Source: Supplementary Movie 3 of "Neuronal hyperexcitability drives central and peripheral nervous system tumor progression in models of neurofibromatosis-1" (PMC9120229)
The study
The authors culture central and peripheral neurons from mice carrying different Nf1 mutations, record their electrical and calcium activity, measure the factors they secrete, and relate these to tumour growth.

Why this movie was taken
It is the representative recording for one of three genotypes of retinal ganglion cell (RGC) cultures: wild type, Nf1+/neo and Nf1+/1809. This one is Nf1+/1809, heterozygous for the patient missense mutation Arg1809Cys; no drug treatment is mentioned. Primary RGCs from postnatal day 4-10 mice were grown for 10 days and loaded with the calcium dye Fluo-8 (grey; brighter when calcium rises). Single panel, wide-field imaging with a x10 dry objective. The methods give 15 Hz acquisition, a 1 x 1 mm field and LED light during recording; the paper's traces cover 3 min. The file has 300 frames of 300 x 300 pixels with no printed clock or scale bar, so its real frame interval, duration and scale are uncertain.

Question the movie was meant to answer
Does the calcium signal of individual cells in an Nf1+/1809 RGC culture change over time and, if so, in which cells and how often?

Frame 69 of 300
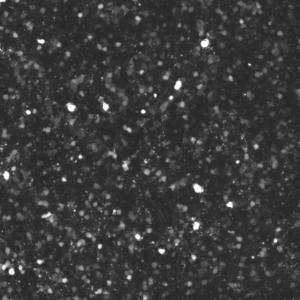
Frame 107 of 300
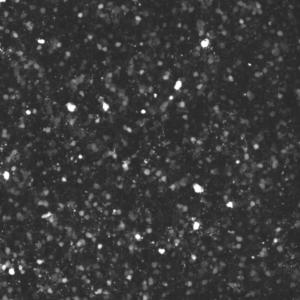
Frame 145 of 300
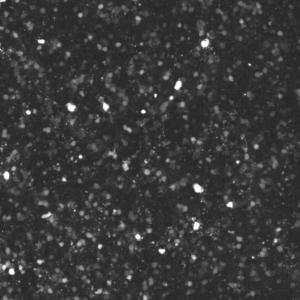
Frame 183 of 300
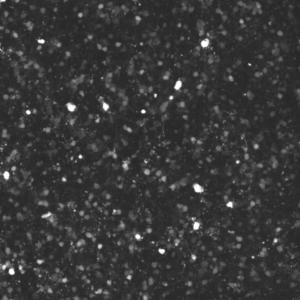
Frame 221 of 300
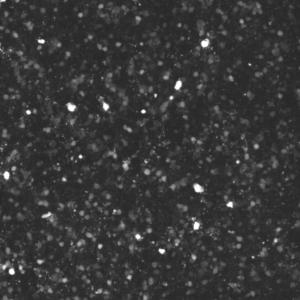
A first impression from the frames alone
A sparse, scattered ensemble of RGCs fires together four times among hundreds of flat cells. Frames: the same minority rises within about three frames near 35-38, 123-125, 188-190 and 257-259, holds, then switches off together, with no travelling front. Knowledge: RGCs are output neurons that make few conventional synapses on one another, so a recurring coordinated ensemble is not the obvious expectation for this culture. Inference: the drive could come from culture-formed synapses, gap junctions between RGCs of one subtype, or surviving amacrine cells. The background asks only about individual cells, so population synchrony adds a second variable that Nf1 mutations might change.

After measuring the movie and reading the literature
Scattered retinal neurons fire together in culture
In one dish of dissociated mouse retinal neurons, about 13 widely scattered cells light up almost together four times in one movie; similar group firing appears in wild-type cells and was not seen in the one movie taken with nerve impulses blocked, so it looks like ordinary network bursting rather than an effect of the mutation.

What is untested comes first: the movies cannot say what couples these cells, which retinal types they are, or whether Nf1 matters. There is one movie per condition, and I did not check whether the TTX pair shows one field.

The event itself is real. Nine of nine core somata, with four more cut by the image edge, brighten at four of four events (frames 36-38, 124-126, 189-190, 257-260), hold a plateau and decay. A detector applied to all cells found 9-11 coincident onsets per event against a null of 7. A more permissive detector confirmed only the first three. No frames are repeated, and background moves by under 0.3 grey while the ensemble rises by 84-89. Decay times differ, so 'switches off together' is only roughly right.

The surprise is smaller than the reader thought. Synchronous groups appear in two of three other untreated retinal movies, including wild type. The third, Nf1+/neo, has looser subgroups. None appears in the TTX movie, and sensory neurons of the same genotype sit at the edge of chance. The best reading is spike-dependent network bursting. The assumption of nearly pure ganglion cells is insecure: Methods describe dissociated retina depleted of microglia without a ganglion-cell purification step, and the two marker panels point different ways. Amacrine drive, culture-formed synapses and electrical coupling all remain open.

The paper half-contains this. Its MEA rasters show aligned bursts, but the passages read do not discuss synchrony, and calcium data appear as single-cell traces. If plotted cells shared one field's bursts they would not be independent samples; whether they did is unknown.

The reader missed cells moving the other way. Twelve of 704 ROIs fall by over 5% on average, at four of four events, and dips found on the first two events recur on the last two in 79% of chosen ROIs, against 17% overall. But this group also dips between events, more ROIs rise than fall, and the image softens slightly at each event. The pattern did not replicate in WT or pre-TTX. A separate rhythm is at least as likely as inhibition, so I treat it as a weak lead.

Retinal waves and correlated events in dissociated sensory neurons are established relatives. A closer paper on dissociated retinal neurons is recalled but was not retrieved. The synchrony is a new case of a known kind.

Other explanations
1. Illumination, focus or compression artefact: <2% for the ensemble. Most cells do not rise, background is nearly flat, decay is slow.

2. Looped or spliced clip: <1% (unequal intervals).

3. DMD patterned light or a light response: about 3%. Methods mention a DMD LED; rises take 3-5 frames and intervals vary.

4. Gap-junction-coupled RGC subtype: about 15%, not testable here.

5. Surviving amacrine cells as drivers or members: about 40%, no identity data. (4 and 5 are mechanisms within network bursting.)

6. Chance alignment of separate rhythmic cells: <1% for the core, by shift nulls.

For the separate dimming group: own rhythm, phase-locked by chance or entrained without inhibition, about 50%; small focus shift or sample movement, about 20%; true inhibition, about 20%.

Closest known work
Nearest opened: PMC9120229 (source, passages): MEA rasters of the same kind of culture with aligned bursts, and TTX block. What remains beyond it is the cell-resolved membership of the calcium ensemble and its matching timing in WT.

PMC7928449 (opened in passages): dissociated adult DRG neurons with correlated calcium events blocked by glutamate antagonists. Same: coupling formed in culture. Differs: neuron type, electrical stimulation, pharmacology done.

PMC4960261 (opened in passages): retinal waves review. Same: recurring correlated ganglion-cell activity. Differs: intact retina with propagating waves.

PMC7759856, PMC4637421, PMC3904909: search entries only, not opened; starburst cells in waves and oscillations in degenerating retina, intact tissue.

Lead from memory, not retrieved or tested: Harris, Coulombe and Feller, J Neurophysiol about 2002, 'Dissociated retinal neurons form periodically active synaptic circuits'. Searches did not return it; if as recalled, little of the synchrony is new.

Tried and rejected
Loop/splice, drift and background: ruled out for the ensemble. The 20-grey detector missed WT events; the sensitive detector found them, so the first WT null was a sensitivity failure. Front test inconclusive. Repeatable onset order: median r 0.94 here and 0.69-0.89 pre-TTX, but 0.05-0.16 in WT; saturation could contribute, so I do not claim a general recruitment order.

Dimming group. For: 18 of 712 ROIs have r < -0.5 (shift null median 0, 95% 1); 56 ROIs chosen on events 1-2 dip again on events 3-4 in 79%, base rate 17%; 44 dip in all four (null 95% 14, max 32). Against: one near-antiphase shift gave 19; ROIs that rise at all four events outnumber those that fall (121 against 94 of 704, chance 44); the group's mean trace also dips between ensemble events (plot); image sharpness falls 0.7-1.8% at events (frame noise 0.26%) with x shift up to 0.07 px; bright ROIs of 100-160 grey dip slightly as a class in most events, and flatness of the brightest may be saturation; not replicated in WT (1 ROI) or pre-TTX (2 ROIs), both within null.

Not run: registration of pre- against post-TTX fields, blockers, identity staining (the last two impossible from movies).

